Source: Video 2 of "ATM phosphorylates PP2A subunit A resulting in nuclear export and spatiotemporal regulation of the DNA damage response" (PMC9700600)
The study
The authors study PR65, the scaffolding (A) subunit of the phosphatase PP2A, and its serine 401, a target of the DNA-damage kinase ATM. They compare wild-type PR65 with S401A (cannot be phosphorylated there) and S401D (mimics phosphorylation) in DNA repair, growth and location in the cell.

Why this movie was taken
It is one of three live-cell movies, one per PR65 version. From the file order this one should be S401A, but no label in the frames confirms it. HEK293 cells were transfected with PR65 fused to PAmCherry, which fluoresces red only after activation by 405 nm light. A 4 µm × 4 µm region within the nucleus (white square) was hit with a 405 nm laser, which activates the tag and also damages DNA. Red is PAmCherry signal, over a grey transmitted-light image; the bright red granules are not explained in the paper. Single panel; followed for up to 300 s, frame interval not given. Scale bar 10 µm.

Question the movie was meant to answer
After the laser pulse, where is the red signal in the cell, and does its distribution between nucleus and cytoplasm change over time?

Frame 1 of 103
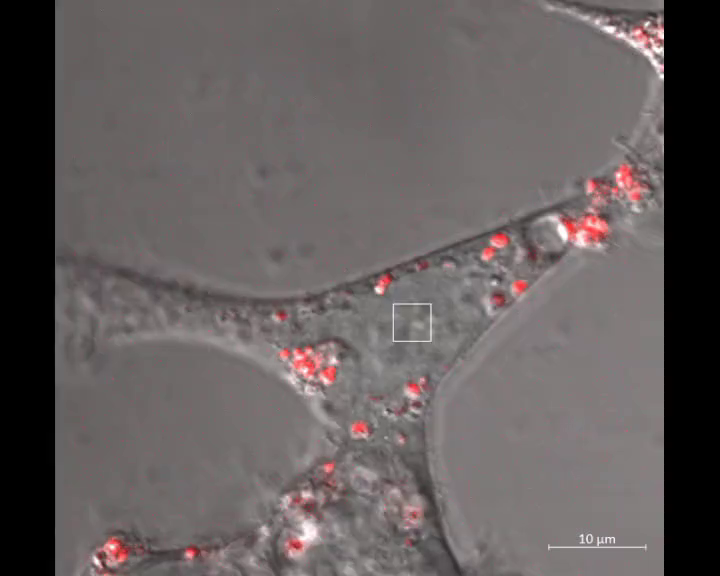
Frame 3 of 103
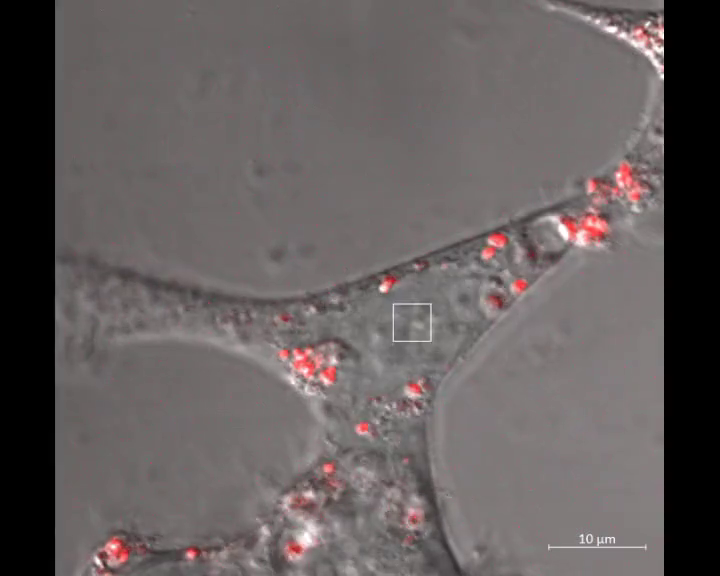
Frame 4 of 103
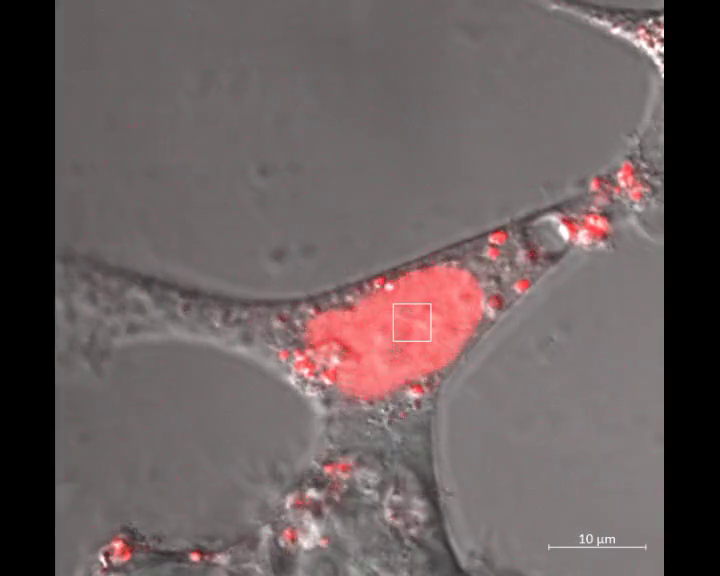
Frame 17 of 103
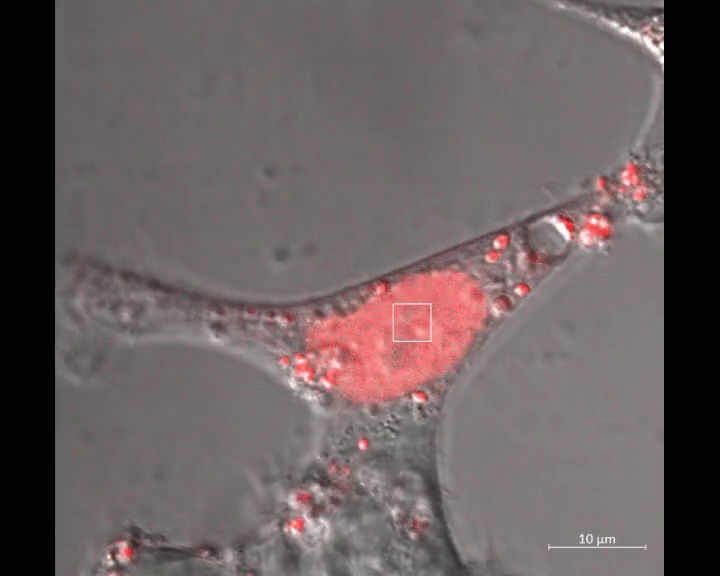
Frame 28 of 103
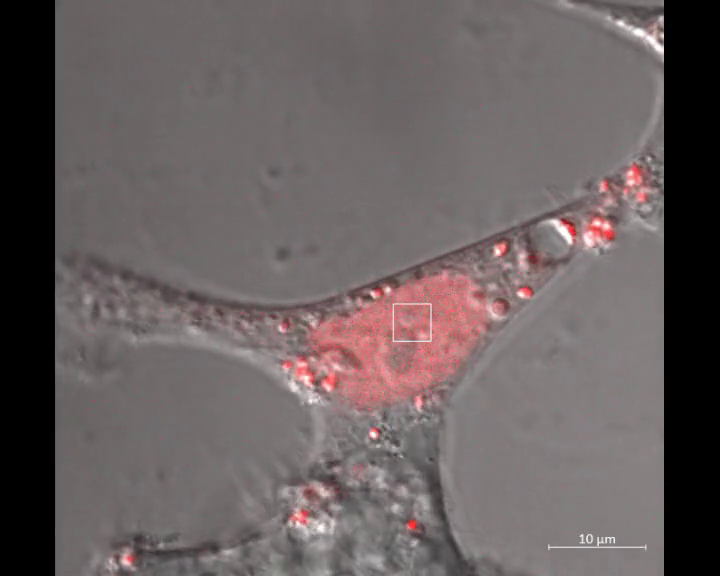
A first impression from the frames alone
Strong nuclear confinement of PR65 is already present in the first post-pulse frame. By frame 4 activated PR65 fills the nucleus and drops steeply at its edge, with cytoplasm at no more than about a tenth of the nuclear level. Per the notes, the companion movies start at cytoplasm/nucleus ratios of about 0.6 and 1.3. The biggest difference between the three cells therefore exists at the first time point, before much ATM-driven phosphorylation and export is likely to have happened. It could reflect a resting or constitutive difference, a cell-to-cell difference, or how much cytoplasm above and below the nucleus the 405 nm light reached, and not export triggered by the damage. That changes which part of the movie carries the S401 information.

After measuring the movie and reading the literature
PR65 was mostly nuclear from the first frame
In the one cell presumed to carry the non-phosphorylatable PR65, nearly all laser-activated protein is already in the nucleus in the first image after the pulse, and this cell's gap from the two others barely changes afterwards, but with one cell per version the cause cannot be told.

What cannot be tested comes first. There is one cell per presumed variant, no z-stack, no measure of total PR65 before the pulse and no ATM inhibitor. The only population data, Fig. 8C, put S401A below WT in starting nuclear/cytoplasmic ratio, the reverse of these movies. So no claim about S401 as the cause can rest on this film.

What is seen? In this cell, the one Fig. 8B labels S401A, the nucleus is evenly red at frame 4, the first image with signal, and cytoplasm inside the outline is at 0.3-12% of its level by location. Nuclear red is at the display ceiling in 43% of pixels, so the true contrast is stronger. Neither of the other two cells looks like this: cytoplasm/nucleus is 0.63 and 1.31 against 0.07 here, and local ranges do not overlap. The observation is confirmed, in 1 of 3 cells.

Is the biggest difference at the first time point? Only in part. The gap between this cell and the presumed WT cell is 8.5-fold at frame 4 and 8.6-fold at frame 54: present from the start, and persistent. But the gap between WT and presumed S401D falls from 2.0 to 0.7, so for that pair the later change matters more. This cell is not static either: its ratio rises about fourfold by frame 54, as WT's does, and cytoplasmic signal itself increases. Clipping, faint late signal and unknown frame intervals limit that comparison.

Is the difference constitutive? Partly supported, about 50%. Unirradiated fibroblasts in Fig. 6A show S401A mostly nuclear and S401D cytoplasmic, and Fig. 8C curves start apart. S401D cytoplasm is brightest in the first frames, as direct activation of a cytoplasmic pool would give. Against it, besides Fig. 8C, WT distant cytoplasm extrapolates to zero about four intervals before frame 4, so exchange during the unrecorded gap could supply much of WT's starting ratio. This cell also has little cytoplasm beside its nucleus, so geometry stays open, as does chance.

The paper already shows resting locations and plots starting ratios, so the finding is largely in it. What it leaves open is why Fig. 8C values (0.016-0.048) are so far from these cells (about 13, 1.6, 0.8). Its methods take cytoplasm only where it is brighter than the nucleus, which would push ratios below one; that is my inference. Fig. S10 shows little damage signal after UV-A without Hoechst, so damage in these films is also assumed. Many cells per variant, a constitutive second tag, and non-damaging activation with and without an ATM inhibitor would decide.

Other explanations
(1) Cell geometry / activation column, about 20%. The main cell is spread with little visible cytoplasm beside its nucleus; the others are more compact. Single-photon 405 nm light activates the full column (established). Against: the S401D nucleus is dimmer than its cytoplasm, which geometry alone does not explain. Untested, no z-data.
(2) Exchange or export in the unrecorded gap before frame 4, about 15%. WT distant cytoplasm fits exponential filling from zero at frame 0.1 +/- 0.3, about 4 intervals before frame 4, so WT could have begun near zero if the gap was that long. Against: near-nuclear WT cytoplasm is already close to plateau at frame 4. Pulse length and frame times are not given, so frame 4 is the first image, not a proven start.
(3) Cell-to-cell variability alone, about 15%; raised from my first draft because n=1 per variant, Fig. 8C has the opposite order, and the Fig. S11 S401A field is bright over much of its outline at 134 s.
(4) Clipping, blur or glare: rejected as the cause; clipping works the other way and empty field reads about 0.

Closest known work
PMC9700600 (source, opened) is the nearest: Fig. 6A resting locations and Fig. 8C starting ratios. Same: variant differences at rest or time 0. Differs: S401A starts below WT in Fig. 8C; authors read the WT decline as damage-triggered export. Left as new: only the separation of starting value from later slope in these three cells, and the mismatch between Fig. 8C and the movies.
PMC5388937 (review, passages opened): photoactivation, FRAP and photoswitching measure ongoing exchange, and GFP crosses the envelope about 100-fold slower than it diffuses within either compartment. Same: even nuclear fill with a sharp edge is ordinary. Differs: not PR65.
PMC8313864 (abstract only): optogenetic YAP1/TAZ entry and exit rates; different protein and method.
The earlier ATM-PR65-HDAC4 neuron paper cited by the source was not found in the open collection (PMC3378917 unavailable).

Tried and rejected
First cytoplasm regions (ring, 'top', 'Larm_near', 'below') lay partly outside the cell or in the neighbour and gave falsely near-zero values; redrawn. The WT time-zero fit is weak because of clipping, and the fit to near-nuclear cytoplasm did not constrain its rate. Frame intervals could not be fixed, so no rates per second. The test of whether the gap is largest at frame 4 came out against that wording. No large frame jump except the pulse and a smaller one at the last frame.

